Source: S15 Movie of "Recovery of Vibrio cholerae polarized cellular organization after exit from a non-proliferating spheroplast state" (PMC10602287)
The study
The authors use live video-microscopy to follow how spherical, non-proliferating V. cholerae cells, made by adding L-arabinose, return to growth once it is removed. They use drugs and a mutation to block different parts of the cell-wall synthesis machinery.

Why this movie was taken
It shows the effect of one of these drugs on ordinary proliferating cells, not on L-arabinose-induced spheres. The cells are exponentially growing N16961 derivatives (strain EPV50) in M9 minimal medium at 30°C with 10 µg/ml mecillinam, which inactivates PBP2, a peptidoglycan synthase that works with the actin-like protein MreB. Single bright-field panel with no fluorescent marker; according to the methods, each bright-field image is reconstructed from a stack of 32 images spanning 1.6 µm below to 1.6 µm above the focal plane, and antibiotics are added to the agarose pad. One frame every 5 min, 192 frames (about 16 h). No clock or scale bar is visible in the first and last frames.

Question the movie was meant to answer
What happens to the shape, size, growth and fate of a proliferating cell over time in mecillinam?

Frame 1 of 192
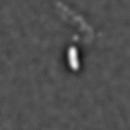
The system is a single *Vibrio cholerae* cell whose shape is held by its peptidoglycan wall, a crosslinked mesh that resists turgor between the inner and outer membranes. In rod-shaped bacteria of this kind, two machines normally share the work of enlarging that wall. The elongasome, in which MreB filaments guide the RodA-PBP2 synthase around the cylinder, inserts new strands along the side wall so the cell lengthens at constant width. The divisome, organised by FtsZ with its own synthase, PBP3, builds the septum and new poles at midcell. Bifunctional synthases such as PBP1a add further material, and in *V. cholerae* the periplasmic filament CrvA biases growth to give the comma shape.

Mecillinam acylates PBP2 and so disables the elongasome while leaving the other synthases able to work. The experiment asks whether a cell that keeps making mass can still hold its width, divide and survive.

At this point the cell still carries the wall it built before the drug could act: it is a gently curved rod, between two and three times longer than wide, with even width, rounded poles and no clear midcell constriction. Its strong, fairly uniform contrast suggests dense, intact cytoplasm. One frame cannot show whether it is growing.

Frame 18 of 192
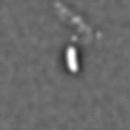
Over about 85 min the cell grows only a little, becoming roughly a tenth longer in small, gradual steps. It stays a curved rod with rounded poles, and neither a division nor a clear constriction appears. Any widening is too slight to separate from the brightening of the whole image, which also means the stronger contrast is not evidence of denser cytoplasm.

The wall is therefore still being enlarged, but slowly for a cell taken from exponential growth. Adaptation to the agarose pad could explain the delay. Alternatively, mecillinam may already be limiting side-wall insertion; in *E. coli*, blocking PBP2 also sets off wasteful cycles of peptidoglycan synthesis and breakdown. The small gain in length could come from bifunctional synthases or from PBP2 not yet inactivated.

Persistence of the rod does not show that the elongasome works: existing peptidoglycan keeps its shape until enough new, misplaced material dilutes it, and this cell has added very little.

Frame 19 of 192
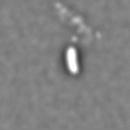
The cell remains an intact, gently curved rod that has not visibly changed course in these 5 min. It appears a few percent longer at nearly the same width, but the whole image also brightens, which enlarges the apparent outline, so this step alone cannot show that growth has sped up. No midcell constriction, bulge or loss of contrast appears, so there is no sign of division, local wall failure or lysis.

This fits the slow enlargement seen so far, with the inherited wall still setting the shape. If mecillinam has inactivated PBP2, the cell has probably not yet added enough wall without elongasome guidance to lose its cylindrical form. A sustained rise in width relative to length over the coming frames would be the first good evidence of that; continued lengthening at constant width would suggest that some elongasome activity remains.

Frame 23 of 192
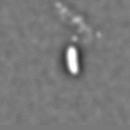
The cell is still enlarging its wall slowly, gaining only about 3% in length over these 20 min while remaining a curved, round-ended rod. Its width rises by about 3% in the half nearest the chain of faint debris and by about 1% in the other half, but so small a change is close to the blur of the cell edge and is not yet a clear loss of width control. The cell's proportions have hardly changed.

If the slight, uneven widening is real, it is what PBP2 inhibition should produce: synthases not guided by MreB, probably bifunctional ones such as PBP1a, would add wall without confining growth to the long axis. Residual elongasome activity remains possible. The cell shows no constriction, so nothing indicates that the divisome has begun to close a septum, and its smooth, unbroken outline shows that the wall still holds turgor.

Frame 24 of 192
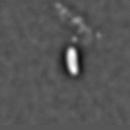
The cell does not measurably grow or change shape in these 5 min: it remains a curved, round-ended rod of about the same length and width. The whole image dims, yet the outline hardly shrinks, so the slow enlargement reported earlier is not just a brightness effect. Compared with an equally dim view about an hour earlier, the cell is roughly a tenth longer and about 4-8% wider, more so in the half nearest the debris chain. A small real widening is therefore likely, which fits synthases enlarging the side wall without full elongasome guidance, although ordinary variation in width could look similar.

With the signal less saturated, the cell body appears slightly fainter in its middle than toward its two poles. This could reflect how cytoplasm and nucleoids are distributed, a slight difference in thickness, or the start of division. It may also have been hidden by saturation before, so it cannot be called a new event. The convex side shows no matching notch at midcell, and the shallow hollow on the other side fits the inherited comma curvature, so there is still no evidence of septum closure. The intact outline argues against lysis.

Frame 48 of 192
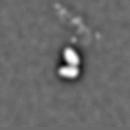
The cell divides: its divisome closes a septum at midcell and makes two daughters of similar size, so the drug has not blocked cytokinesis. No clear constriction is present 20 min into this interval, but a shallow waist appears by 40 min and is deep by 60 min. By 80 min one daughter has swung nearly perpendicular to its sister while touching it at one end. Septal wall, made by FtsZ-guided PBP3, was probably split by hydrolases, perhaps unevenly, so the last link acted as a hinge. The fainter middle seen earlier may have been an early sign of this.

Growth also quickens: the daughters' combined length is about 40% greater than the mother's. They are stubby, under twice as long as wide, and only slightly broader than she was. Newborn cells are short anyway, so shape alone does not prove elongasome failure; inheriting the mother's side walls would keep them oblong. Both outlines stay intact, with no lysis.

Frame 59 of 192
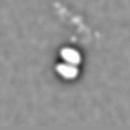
Both daughters keep growing without dividing again, and they now gain proportionally more width than length. Over 55 min each widens by about 15% but lengthens by only 6-7%; the daughter nearer the debris chain shows this best, changing from a narrow oval to a plump one. Rising image brightness pads every edge and may exaggerate this change.

Brightness explains less well the uneven shape its sister acquires, mostly in the last 20 min. Its end beside the division junction, presumably the new pole, becomes broad, while its free end stays narrow. This fits loss of elongasome guidance: older wall at the inherited pole would keep its shape while synthases not directed by MreB, perhaps PBP1a, enlarge the rest. Tilting or contact with its sister could also contribute.

The daughters pivot toward side-by-side alignment, probably through growth and adhesion in the confining pad. Neither shows a clear new constriction or lysis, so the wall still bears turgor.

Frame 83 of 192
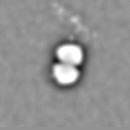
Both daughters are now clearly losing their rod shape. Over 120 min each becomes about 40% broader but only 15-20% longer, so its length falls from about 1.5 to 1.25 times its width: a plump oval becomes a rounded cell that is still longer along the contact than across it. Because they keep swelling even when the image dims midway, brightness cannot explain this. It is the strongest evidence so far that growth has lost its axial guidance, as expected when PBP2 is inactivated: synthases independent of the elongasome, probably including PBP1a, enlarge the wall in all directions.

The sister farther from the debris first becomes angular, then its narrow free end fills out, mostly in the last hour. This weakens my earlier idea that old polar wall was keeping that end narrow; a tilted or still-reshaping cell is as plausible.

Neither daughter shows a new constriction despite substantial growth, so mass increase has probably outpaced division. In *E. coli*, extra FtsZ makes the elongasome dispensable (PMC5549755), so too little FtsZ for so wide a cell is one possible reason, though why it helps is not settled. The fainter zone where the sisters touch is probably optical overlap, and their intact outlines argue against lysis.

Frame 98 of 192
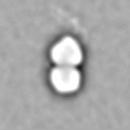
Both daughters keep making wall and cytoplasm without dividing, and now grow mostly along what was their short axis, away from their shared contact. Over 75 min the daughter beside the debris gains nearly half in that direction and her sister about a quarter, but they gain only 15-20% across it, so both approach equal dimensions. Growth not tied to the old long axis again fits PBP2 loss.

Enlargement is not uniform, though. The daughter beside the debris first domes, then becomes distinctly pointed within about 50 min, and the point later broadens. Locally excessive insertion or weaker wall could produce this, but it arises where a debris particle touched the cell, so adhesion or optical merging is possible. Her sister's free end flattens, and their contact widens, probably as growing cells press together.

A fainter central streak, varying between frames, could reflect nucleoid arrangement, thickness or an early division plane perpendicular to the last. Without paired notches, division is unproven. Neither cell lyses.

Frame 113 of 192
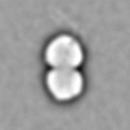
Both daughters go on enlarging without dividing, and their growth is now more even in direction. Over 75 min the daughter beside the debris gains about a sixth parallel to the contact and a tenth across it, while her sister gains about a fifth both ways. Their outlined area rises by roughly 35-40%, so synthesis continues although no new paired constriction forms. This is the expected outcome when PBP2-directed insertion is lost.

The first daughter's point fills out into a dome, so it was not a growing bulge; her sister's free end stays angular, so wall expansion is still not perfectly uniform.

The fainter streak in each cell broadens gradually into a wide central zone instead of sharpening into a line, which weakens my suggestion of an early division plane. Thicker, rounder cells changing the optical contrast probably explain it. A small faint spot comes and goes in the first daughter. Enlarged *E. coli* protoplasts can form vacuoles bounded by plasma-membrane material (PMC7264237), but this movie cannot identify the spot. Continuous outlines argue against lysis.

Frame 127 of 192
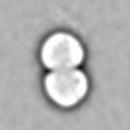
Both daughters continue to enlarge without dividing, and the sister farther from the debris now grows faster. Over 70 min she gains about a sixth in both dimensions, while the first daughter gains about 14% along the contact and 10% across it. Slight brightening inflates both figures but not the difference between them. The first daughter becomes smoothly rounded, whereas her sister's flattened end changes into a blunt point, so insertion or wall stiffness probably still varies around her surface. Their contact barely widens and tilts slightly, which suggests rounding and pivoting more than flattening together.

The first daughter's faint spot blends into a mottled centre. A new spot gradually becomes distinct near her sister's flank in the last half hour. An internal vesicle is plausible, since a sphere needs less envelope per volume and may accumulate excess membrane, but local thickness or cytoplasmic differences could look similar. Neither daughter constricts or lyses.

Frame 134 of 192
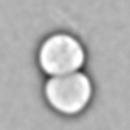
The daughters keep adding envelope without dividing, and the sister farther from the debris becomes rounder. Over 35 min both widen by roughly 5% along their contact. Her blunt point softens, mostly in the last 10-15 min, so it was not a lasting weak spot.

Their contact also changes from a blurred bridge into a distinct curved boundary, with the first daughter bulging into her sister. This supports two separate cells pressed together; the curve could mean that the sister has lower turgor or a softer wall, though partial overlap would look similar.

The sister's faint spot grows more distinct, then fades within about 10 min. A vesicle could have moved or fused with the inner membrane, but her rim dims at the same time and her interior becomes more uniform. The first daughter dims less, so slight dilution or leakage of the sister's cytoplasm is possible; a change in cell height or optical contrast is equally plausible. Her outline stays continuous, so lysis is not shown.

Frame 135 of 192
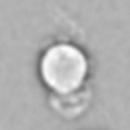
The sister farther from the debris lyses within this 5 min interval: her envelope fails, her dense cytoplasm escapes, and only a faint, cup-shaped ghost with irregular inner fragments remains. After hours of enlargement without division, her wall probably developed a gap that turgor forced open. Continued hydrolase activity with misplaced synthesis could cause this, but the rupture itself falls between frames and cannot be located. Her rim's earlier dimming now looks more like pre-lytic leakage or dilution, though an optical change is still possible.

The surviving daughter shifts into the vacated space, leaving the debris chain behind, and becomes roughly a fifth longer toward the ghost while barely widening. Her tapered end pushes into its cup. Such a fast change is too large for ordinary growth at the earlier rate; release from her sister's pressure, pulling by attached envelope, flattening under the pad or exposure of a part hidden by overlap are likelier. She still has strong contrast and a continuous outline, so mecillinam has not killed both sisters simultaneously.

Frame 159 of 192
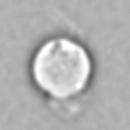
The surviving daughter keeps enlarging for two hours without dividing, so her sister's lysis neither stops her synthesis nor damages her envelope lethally. She gains about a quarter in both width and length, while the taper toward the ghost broadens into a blunt lobe. Her body therefore becomes rounder, as expected when wall growth lacks elongasome guidance; the shoulders beside the lobe may be left from contact with her sister, and they do not deepen into a division constriction.

Inside her, a small low-contrast spot becomes distinct after about 80 min near the side opposite the ghost, then reaches her edge and lengthens into a cleft-like patch, with fainter patches deeper in. A fluid-filled vesicle or an inward fold of surplus inner membrane is plausible, but unlabelled contrast cannot tell these from locally thin cytoplasm. Her rim stays strong, unlike her sister's before lysis.

The ghost's inner fragments gather into two patches within about half an hour, and one flank fades over the first hour. The two patches then remain to the end of the interval, so part of the broken envelope or trapped cell contents resists dispersal.

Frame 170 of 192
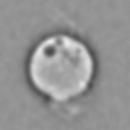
The surviving daughter keeps enlarging without dividing, about a tenth in both width and length over 55 min, while she develops a rounded low-contrast compartment beneath her envelope. Her cleft-like patch resolves into a small spot at the edge and a deeper one. The deeper spot is round within about 20 min, fades briefly, then darkens and enlarges over the last 20-25 min to roughly a fifth of her diameter. The cleft therefore now looks more like neighbouring pockets than one continuous fold.

This strengthens the case for a fluid-filled vesicle, or a periplasmic pocket, made from inner membrane that surplus lipid synthesis supplies beyond what a sphere's surface needs. It could swell by taking up fluid or fusing with smaller vesicles, but no fusion is visible. The fainter patches remain irregular and unidentified.

Her lobe toward the ghost hardly widens as the main body expands, so local wall or attachment may restrain it. Her rim fades at the end, but so does the background, and her outline stays continuous, so lysis is not shown.

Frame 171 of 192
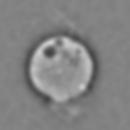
The surviving daughter does not measurably grow, divide or lyse in these 5 min, which is expected because her recent growth of about a tenth per 55 min would add only around 1% in one frame. Her lobe toward the ghost keeps its shape.

Her round compartment holds its size and its place beneath the envelope, still separated from the small spot at the edge by denser cytoplasm. Its sharp, stable border fits a membrane-bound, fluid-filled vesicle or periplasmic pocket better than a passing thin patch of cytoplasm, though unlabelled contrast cannot prove a membrane. Any further swelling is too small to detect. The fainter patches also keep their arrangement, so they are probably real structures, perhaps smaller or out-of-focus vesicles.

Her rim and interior dim again, but the background dims by a similar amount, so this is not evidence of the leakage suspected in her sister before lysis. Her continuous outline shows that the envelope still holds.

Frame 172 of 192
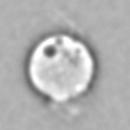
The surviving daughter shows no measurable growth, division or lysis in these 5 min: her diameter, her lobe toward the ghost and her unbroken outline are all kept. Her rim and interior regain strong contrast as the whole image brightens, so the preceding dimming was probably optical and not the start of the leakage suspected in her sister.

Her round compartment keeps its size and place, with the small spot still separate at the edge and the fainter patches in the same arrangement. It stays far less dense than the surrounding cytoplasm despite the brightening, which again fits a fluid-filled vesicle or periplasmic pocket. Its greater apparent contrast follows the image change and does not show filling.

A small dense spot near the rim, on the flank beside the lobe, sits slightly farther inward and toward the lobe. It could be a mobile inclusion or a fold of envelope, but one small shift cannot decide.

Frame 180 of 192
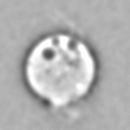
The surviving daughter keeps enlarging without dividing, about 7% in both width and length over 40 min, and a second large low-contrast pocket opens beneath her envelope. It forms near the small edge spot, where her rim already had a shallow notch. That notch deepens visibly by 25 min, and within another 10-15 min it is a rounded pocket pushing into dense cytoplasm. Forming at the edge fits inner membrane folding or detaching inward, so that fluid collects in a widened periplasm. In this study's labelled recovering spheres, similar low-contrast pockets at the edge hold a periplasmic marker, and in *V. cholerae* spheres made with other beta-lactams the periplasm gathers into one compartment that pushes the cytoplasm aside (PMC4401780). Surplus lipid synthesis could supply the membrane, though a vesicle reaching the edge would look similar.

Her first large compartment swells slightly for about 25 min, then shrinks slightly as the new pocket opens, so its growth is not continuous. A faint spot also appears deeper inside late on and already weakens by the end; it may be a small vesicle passing through focus.

The dense spot beside the lobe hardly moves, which weakens my suggestion of a mobile inclusion. Her strong rim and unbroken outline argue against lysis.

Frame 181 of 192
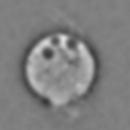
The surviving daughter shows no measurable growth, division or lysis in these 5 min. Her diameter and her lobe toward the ghost are unchanged, as expected when recent growth amounts to only about 1% per frame. Her rim and interior dim roughly in proportion to the background, so this is not evidence of the cytoplasmic leakage suspected in her sister before lysis.

Her low-contrast pockets keep their arrangement. The newer pocket and the small edge spot now look rounder and better defined, but less saturation of the surrounding cytoplasm could explain this. The largest compartment has not swollen further. Round profiles fit fluid held under tension by inner membrane, either as closed vesicles or as periplasmic pockets. Only a thin, weak rim separates the two edge pockets from the outside, which slightly favours periplasmic pockets, but blur prevents a firm choice.

The faint deeper spot is still there, weakly, so its passing through focus remains unproven.

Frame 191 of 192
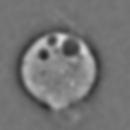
The surviving daughter keeps enlarging without dividing, about 9% in width and 6% in length over 50 min, while her newer pocket swells much faster than she does. It grows from about 15% to over 20% of her width, expanding quickly in the first 10 min, then more gradually, rounding as it presses into dense cytoplasm. Fluid uptake together with fresh inner membrane is probable; absorption of the irregular patches beside it, which fade, is possible, but no fusion is visible.

Her first compartment loses volume instead. Within 10 min it becomes fainter and irregular, and by 15-25 min it is round again but about a sixth narrower; it then darkens and slowly refills. Its shrinkage coincides with the newer pocket's fastest swelling, so fluid may have passed between them through a connected periplasm or by leakage, though a change in depth could contribute and no channel is seen. The small edge spot enlarges slightly. The faint deeper spot persists, so it was not just passing through focus.

The shoulder beside her lobe fills out, leaving a smaller, more pointed tip. The dense spot there seems to drift inward, reviving a mobile inclusion. Her outline remains continuous, without lysis.

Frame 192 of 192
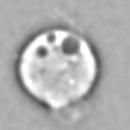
The surviving daughter is still intact and does not measurably grow, divide or lyse in the last 5 min. She appears 1-2% wider, but the brightening image pads her edge by about as much. The whole cell and her contents shift together slightly, away from the ghost, so this is not internal movement. The dense spot keeps its place relative to her outline, so its mobility remains unproven.

Her three main low-contrast pockets keep their arrangement and nearly their size, staying sharply round within dense cytoplasm. This fits fluid bounded by membrane, although vesicles and periplasmic pockets still cannot be told apart.

Over 16 h, this cell therefore completed one division in mecillinam, then its daughters swelled toward spheres without dividing again. One lysed; the other was still enlarging over the final hour. This fits a PBP2 block that removes width control and, probably indirectly, division, while other synthases continue wall growth. One lineage cannot show how often either fate occurs.

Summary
*V. cholerae* keeps its rod shape by directing wall synthesis: MreB-guided RodA-PBP2 elongates the side wall, while FtsZ and PBP3 build the septum. Mecillinam inactivates PBP2, leaving other synthases to enlarge the wall. For about 2 h the cell lengthened slowly, widened by only a few percent and remained a curved rod, because its existing wall still set its shape. It constricted at about 2.6-2.9 h, and its two daughters were nearly perpendicular by about 3.3 h. From about 4-5 h both grew without dividing again, gaining width faster than length, and became rounded between about 5 and 8 h. One lysed between frames 134 and 135 (about 11.1 h), leaving a ghost. The survivor kept enlarging to the end (15.9 h), reaching between seven and eight times the starting cell's width. From about 14 h, sharply round low-contrast pockets became prominent inside her. Synthesis thus continued after axial growth and division had failed.

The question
The movie answers clearly for this lineage and only partly for mecillinam in general. Shape: the rod (frame 1) makes stubby daughters (48), which become rounded (83-127) and finally nearly spherical apart from a lobe (171, 192). Size and growth: enlargement is slow at first, then continues for hours in both width and length. Division: one septum closes (between 24 and 48), and none afterwards. Fate: one daughter lyses (134-135), while the other is intact at frame 192. The changes fit PBP2 loss, and the companion movie of cells treated with the MreB inhibitor A22 also shows rods becoming large rounded cells, though after more than one round of division. The movie includes no untreated cell, enzyme measurement or drug washout. It therefore cannot prove the mechanism, show how often cells lyse, or tell whether the survivor could recover.

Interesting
1. The survivor forms round low-contrast pockets (170-192). One swells to over a fifth of her width while another, after swelling, shrinks (178-186) and then partly refills. Surplus inner membrane could enclose fluid as vesicles or periplasmic pockets. In the study's labelled recovering spheres, low-contrast pockets at the edge hold a periplasmic marker, and A22-treated cells also form dark round pockets when large, so periplasmic fluid is the likelier content. I am fairly confident they are real structures, less so of their identity or of any exchange between them. A membrane dye with periplasmic and cytoplasmic fluorescent proteins in mecillinam would test this.

2. Sisters with the same exposure differ in fate: one lyses, while the other survives at least 4.8 h longer. The lysing sister's rim dims shortly before, perhaps from leakage. The difference is certain; its cause and the leakage are uncertain. Many lineages with propidium iodide and a fluorescent D-amino acid could link lysis to permeability or uneven wall synthesis.

3. The survivor's lobe toward the ghost persists as her body expands (159-192). Less-growing wall, perhaps from the division site, or attachment to the ghost could restrain it. I am confident it persists, but not why. Pulse-chase wall labelling would test for old wall, and isolating daughters by microfluidics would test attachment.

